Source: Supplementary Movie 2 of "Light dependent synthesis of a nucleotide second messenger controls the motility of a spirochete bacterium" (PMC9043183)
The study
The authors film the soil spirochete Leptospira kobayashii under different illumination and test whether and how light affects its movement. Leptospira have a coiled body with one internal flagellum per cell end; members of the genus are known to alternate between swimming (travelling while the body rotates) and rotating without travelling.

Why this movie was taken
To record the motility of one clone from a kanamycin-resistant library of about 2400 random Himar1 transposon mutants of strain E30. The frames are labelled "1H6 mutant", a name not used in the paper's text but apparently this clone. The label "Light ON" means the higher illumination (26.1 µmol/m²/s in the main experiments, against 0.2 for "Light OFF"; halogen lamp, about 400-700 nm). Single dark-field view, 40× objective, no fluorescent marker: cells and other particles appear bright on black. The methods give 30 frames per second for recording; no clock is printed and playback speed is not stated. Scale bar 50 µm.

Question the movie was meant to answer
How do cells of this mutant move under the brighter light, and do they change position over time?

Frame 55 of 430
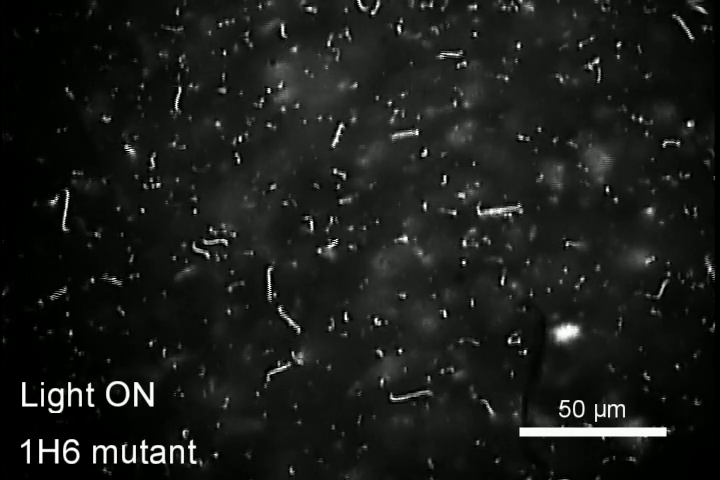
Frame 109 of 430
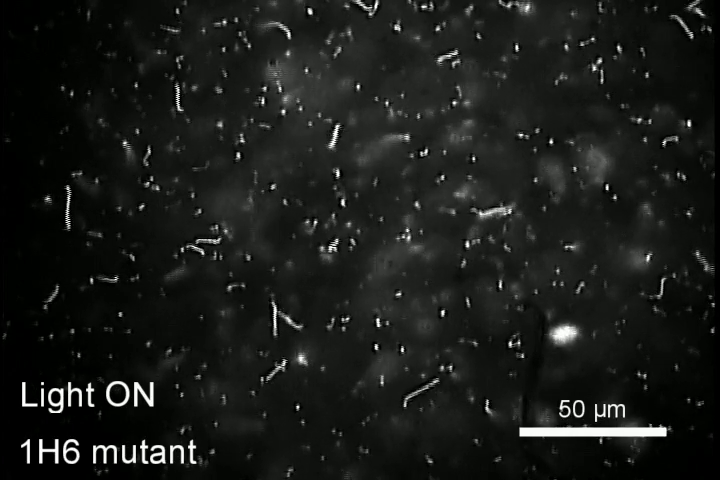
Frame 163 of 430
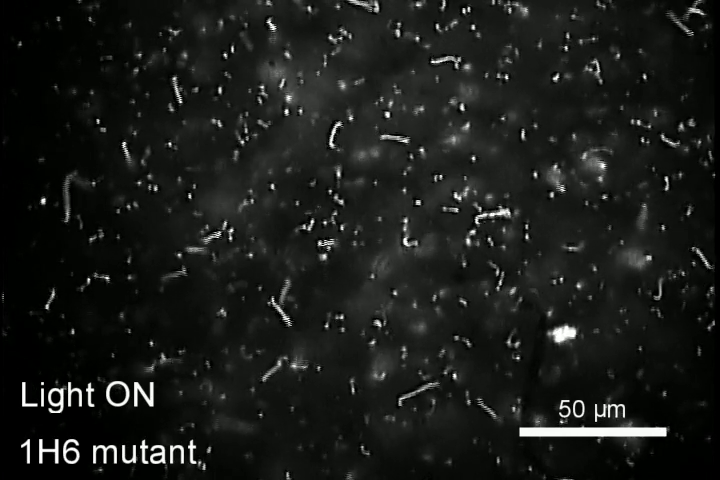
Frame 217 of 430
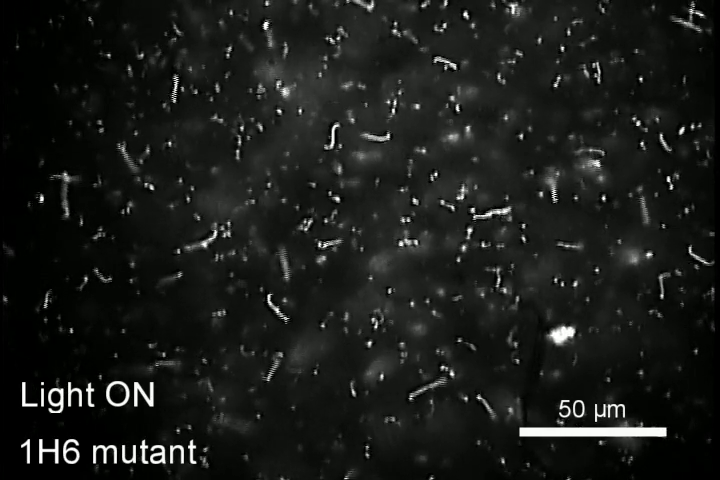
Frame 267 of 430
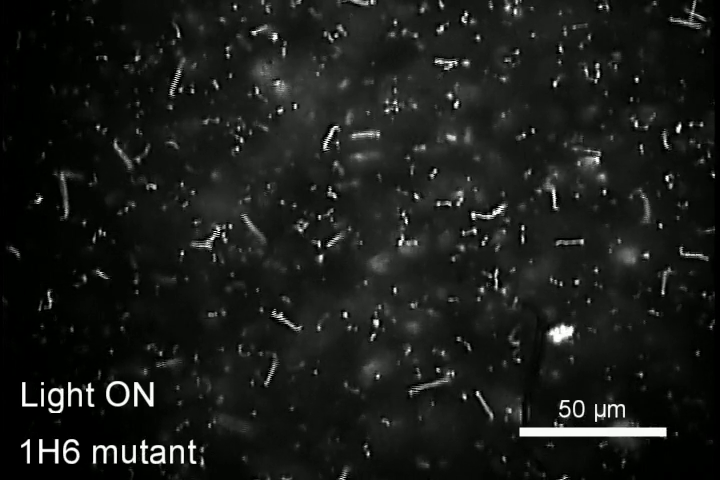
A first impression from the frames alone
The swimmer reverses exactly where it overlaps another cell and backs out along its entry line. Seen: after about 20-25 µm of travel it stops near frame 120 over the neighbour's end, then withdraws about 13 µm with its former rear end leading, at a pace at least as fast as the approach. The neighbour hardly moves. Established: reversal in Leptospira requires the two ends to exchange forms, and in one study L. kobayashii reversed when caught in gel but not in free liquid. Inference: a cell-cell encounter may load one end and trigger switching. Spontaneous switching or passing at another depth remain possible, and this is one event.

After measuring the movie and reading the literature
Swimmer reverses after passing over another cell
One spiral bacterium swims almost wholly past the end of another cell, then stops and backs away out of focus along a tilted path; its front end was not blocked by that neighbour, and what made it turn cannot be told from one event.

What cannot be decided comes first: there is one reversal of one swimmer, no depth measurement and no reversal rate for this mutant, so whether contact alters reversal is untested.

What is seen is a real reversal. A mutant Leptospira swims about 24 µm down the field, turns at frame 118 and withdraws with its former rear leading; its centre is back about 17 µm by frame 186. A two-segment fit follows both cells, and drift is far too small to produce this.

The reader saw a cell run into a neighbour and back out the way it came. The frames show otherwise. Overlap begins at frame 85; by the turn the neighbour's tip lies at the swimmer's trailing end and the leading end is about 11 µm further on, with nothing in focus ahead. The body then tilts by about 20 degrees and the exit track departs sideways by up to 6 µm. The exit (9.2 µm/s at 30 fps) beats the average approach (6.8) but not its last stretch (12.3).

Between frames 113 and 119 the swimmer's brightness halves and its image widens, while the neighbour stays sharp. Still blurred, it crosses the neighbour's tip again without stopping. On the way out the cells are probably at different depths; on the way in both were sharp, and contact is not excluded. The neighbour shifts about 4 µm, but along its own axis and more than 30 frames after the turn.

Some measurements go against an ordinary reversal. This is the cell's only sustained reversal in 430 frames, and it falls in its 80 overlapped frames; there is none in 121 later moving frames. A brief stall at frames 91-96 also falls in the overlap. With one event, chance placement remains quite possible. An earlier study saw no reversals in 24 L. kobayashii cells in liquid.

The paper itself shows one wild-type cell, with no neighbour in view and at lower light, that runs about 24 µm, rotates in place and reverses, and it plots swim-to-rotation rates. The known load effect concerns an end inserted in agar, and jammed E. coli are stopped at the head; neither matches a free front end.

I conclude that the front-end collision is not supported (about 3%). A spontaneous reversal seen in projection is the best inference (about 75%); a catch along the body or at the rear (about 12%) and an unseen boundary in depth (about 9%) remain. Neither other movie gave a repeat, and neither was a fair test. Reversals of many swimmers scored against three-dimensional distance to the nearest cell would decide it.

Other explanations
(a) Head-on contact loads the front end (about 3%): against, the front is free by about 11 µm at the turn and the cells differ in focus just after it. (b) The trailing end, or the body sliding over the tip, catches on the neighbour and helps trigger reversal (about 12%): for, tip at the rear end at the turn, projected gap about 0.5 µm; stall at frames 91-96 also in overlap; both cells sharp until about frame 113, so earlier contact is not excluded; the only sustained reversal is in the overlap. Against, the swimmer re-crosses the tip freely; the neighbour's 4 µm shift starts more than 30 frames after the turn, is along its own axis and opposite in x to the swimmer. (c) An unseen boundary or object in depth (about 9%): for, sudden defocus and tilt at the turn; against, nothing visible, depth not recorded. (d) Drift, splice or identity swap (about 1%): drift is too small, frame differences smooth, cell followed continuously.

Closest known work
Nearest: PMC9043183 Supplementary Fig. 3e (opened): same species, nearly the same displacement curve, no neighbour visible; wild type at lower light. PMC7434897 (opened): L. kobayashii reverses more with one end inserted in agar (20 cells) than in liquid (24 cells, no reversals); differs because the trigger is gel around an inserted end, and its zero in liquid speaks against frequent spontaneous reversal in that medium. PMC8837006 (opened): review; reversal by exchange of end shapes, more frequent in viscous media; random switching possible but called insufficient. PMC7326100 (opened): jammed E. coli back out of crowds; different organism, jammed at the head. PMC10803039 (not opened, abstract): contact modulates reversal in Myxococcus, a surface glider. Left as new: only that one lprA-disrupted mutant cell reverses after a long run; no mechanism.

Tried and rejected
Automatic tracking with a reversal score in the main movie found 0 reversals in 63 tracks but missed the known one, so it is not used as a rate. In Movie 1 the single hit was a merged pair and the inspected zigzags were circular swimming, so I claim no wild-type reversal from that movie. The first version relied on overlap filling 52% of frames 30-185; over all the cell's moving frames the share is lower, and the later path has no reversal, so the probability was lowered. Overlap with other cells was not measured in frames 206-430. Searches for Leptospira cell-cell contact reversal gave no direct report. Drift and splices rejected.

